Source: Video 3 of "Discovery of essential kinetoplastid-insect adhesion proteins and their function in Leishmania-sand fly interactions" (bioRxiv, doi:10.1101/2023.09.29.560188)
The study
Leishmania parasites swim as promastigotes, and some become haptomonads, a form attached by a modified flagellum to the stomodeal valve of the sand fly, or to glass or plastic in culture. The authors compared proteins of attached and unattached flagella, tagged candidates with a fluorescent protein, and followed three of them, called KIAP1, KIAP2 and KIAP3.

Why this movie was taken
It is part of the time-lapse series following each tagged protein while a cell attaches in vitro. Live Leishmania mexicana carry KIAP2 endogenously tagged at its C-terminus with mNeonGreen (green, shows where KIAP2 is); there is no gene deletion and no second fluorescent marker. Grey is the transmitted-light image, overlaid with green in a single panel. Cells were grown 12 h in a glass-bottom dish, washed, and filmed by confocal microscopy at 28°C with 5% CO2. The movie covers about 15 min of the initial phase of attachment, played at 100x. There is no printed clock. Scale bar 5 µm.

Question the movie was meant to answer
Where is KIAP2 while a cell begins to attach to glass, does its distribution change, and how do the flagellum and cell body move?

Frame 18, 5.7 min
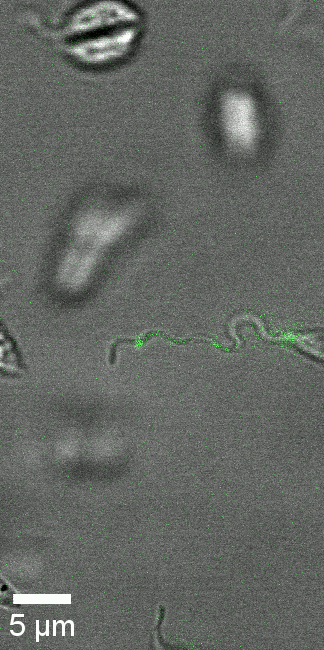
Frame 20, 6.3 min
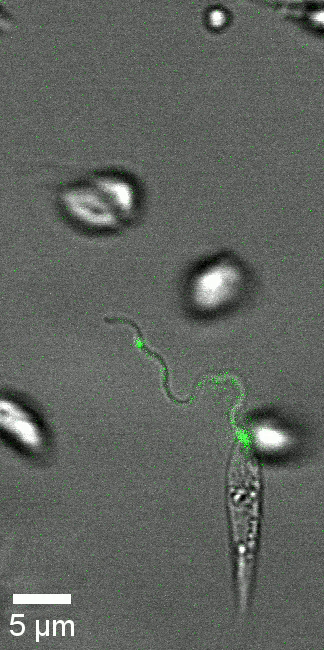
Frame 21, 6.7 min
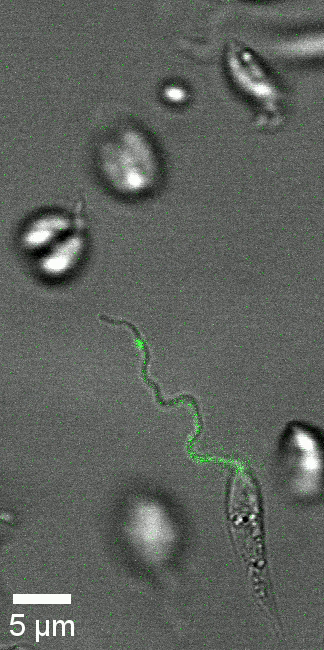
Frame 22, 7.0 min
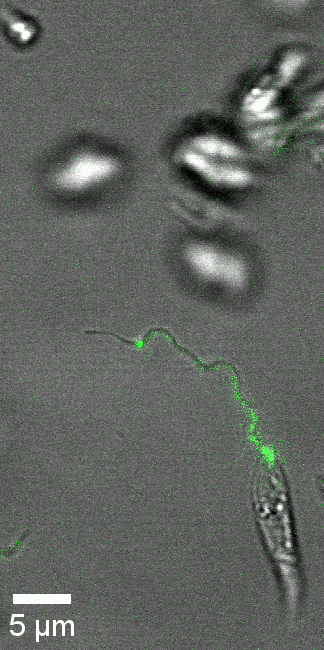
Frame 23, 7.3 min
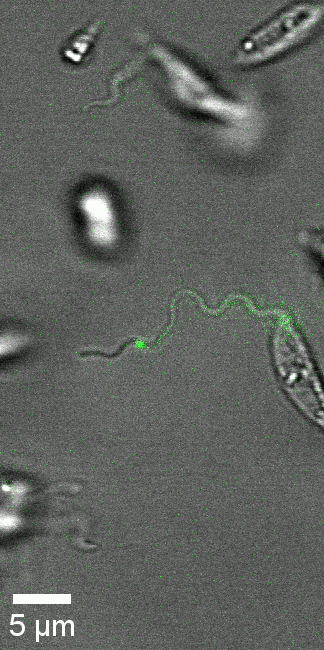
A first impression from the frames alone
Slippage through a fixed contact goes one way, in the swimming direction, like a ratchet or slip ring. The free end grows from about 1.5 to 10-11 µm while the anchor stays within a few tenths of a micrometre and the total length stays near 20-23 µm. No clear backward slip is seen, even when the body backs off about 2 µm (6.3-6.7 min) or swimmers collide with it. Promastigotes are known to swim flagellum-first, driven by tip-to-base waves, so outward sliding is the direction a still-swimming axoneme would take through a loose ring. Inference: the adhesion is coupled to mobile membrane and not to the axoneme. A motor walking the adhesion toward the base, as in flagellar gliding of other organisms, would give the same geometry.

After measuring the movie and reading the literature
Parasite threads its flagellum outward through fixed anchor
In three of three filmed Leishmania cells where it could be measured, the flagellum slid net outward past a fixed sticky point as the body approached; whether the contact is a true one-way ratchet was not tested, and the sliding itself was already described in 2023.

The ratchet cannot be judged here: no movie has frames faster than the beat, a mark on the axoneme, a paralysed cell or a backward pull on the contact. What can be judged is the net sliding.

A promastigote that first sticks far from its body must bring the body to the contact. It does so by threading its flagellum outward past it. The KIAP2 focus stays within 0.2 µm for nine minutes. The free end lengthens from 0.4 to 11.1 µm by 11.7 min, while the stretch between focus and body shortens from 21.6 to 12.2 µm. In 11 of 13 traced frames the two mirror each other (r = -0.99; total 22.6 +/- 0.7 µm). The match is not perfect: the slope is -1.18 and later totals are about 1 µm lower, which faded tips could cause. Sliding is fastest, 1.7 µm/min, between 5 and 8 min and nearly over by 12 min.

Net outward sliding occurs in 3 of 3 testable cells: this one, Video 1 (6.4 to 14.4 µm) and Video 2 (5.4 to 9.6 µm). Video 4 starts with the anchor at the cell tip. In Video 2 a flagellar loop goes from the body side of the anchor to the far side. Its distance to the tip, 11.3 before and 9.8 µm after, is too variable to call it a fixed mark.

Strict one-way motion is not shown. Nine of 31 intervals in this movie are negative, though in the main slide only 1 of 11, by 0.1 µm. The largest, frame 33, is probably a faded tip because the proximal part did not lengthen; frame 34 could not be checked. In Video 2, 6 of 16 intervals are negative, two by more than 2 µm, unchecked. The body's retreat at 6.3-6.7 min is the flagellum straightening.

The cause is untested. Flagellum-first swimming has the right direction. Dynein-driven gliding in Chlamydomonas has the same polarity but is about fifty times faster. KIAP2 is concentrated between the foci, as the authors' suggested traction would need, though that part is wavy, not taut.

The source says the point stays fixed while the flagellum moves freely and the body comes to it (Fig. 2d,e; Extended Data Fig. 3a,b). The earlier eLife paper, PMC10195081, says the attachment region 'appeared to slide along the length of the flagellum'. The phenomenon is known. What remains is a net direction in three cells, a rate, and complementary lengths in one: useful measurements, modest novelty.

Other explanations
1. IFT/dynein walking the adhesion toward the base. For: in Chlamydomonas surface-fixed retrograde trains pull the cell toward the flagellar tip, same polarity (PMC3679542). Against: 1.49 µm/s there, about 50 times faster than 1.74 µm/min here; a loaded clutch could be slow. About 25%. Untested.
2. Shortening of KIAP2-linked filaments pulling the body in (the authors suggest a traction force). For: green is concentrated between the foci, 26-74 versus 5.5-11.4 in the free end, background 5.5-7.9 (5 frames), and the segment is brighter as it shortens. Against: the segment is wavy or looped, not visibly taut. About 25%. Untested.
3. Growth at the tip: the proximal part loses about as much as the free end gains, and total does not rise; <3%.
4. Focus or projection: can explain isolated dips and part of the falling late totals, not the 10 µm trend; <3% for the trend.
5. Moving anchor: range <0.2 µm; rejected.

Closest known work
Nearest: PMC10195081 (opened; earlier eLife 2023 paper on the same in vitro attachment): in stage 3 the cell moves relative to a fixed point while 'the attachment region appeared to slide along the length of the flagellum'; loop in 7 of 10 cells; early adhesion reversible. Same phenomenon. Left as new: net direction in 3 cells, a rate, complementary lengths in one cell.
PMC11322530 (opened): published source, same statement.
PMC3679542 (opened): Chlamydomonas gliding by dynein-1b; same polarity, far faster, other organism.
PMC11148470 (opened): L. mexicana IFT and beat; no adhesion sliding in passages read.
PMC13416946 (opened): KIAP4 time-lapse with initial and stable adhesion points; my terms found no sliding.
PMC11520290 (opened): Crithidia adheres near the flagellar base.
PMC12233823 (opened): paralysed PF16 mutants; does not test this in passages read.

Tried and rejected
Tip growth; moving anchor; the body retreat at 6.3-6.7 min as evidence of one-way resistance (straightening); the frame 33 dip as back-slip (proximal length unchanged). Not used: automatic magenta-peak tracking in Video 2, which gave a spread of 10 x 16 px by picking other signals, so the fixity of that anchor rests on its position by eye in a check and on the source. Not traced: 25, 28, 31, 37, 38, 40, 41, 45 of the main movie (overlap, unclear tip or not needed). The Video 2 loop as a precise fixed mark: its distance to the tip differed by 1.5 µm before and after.

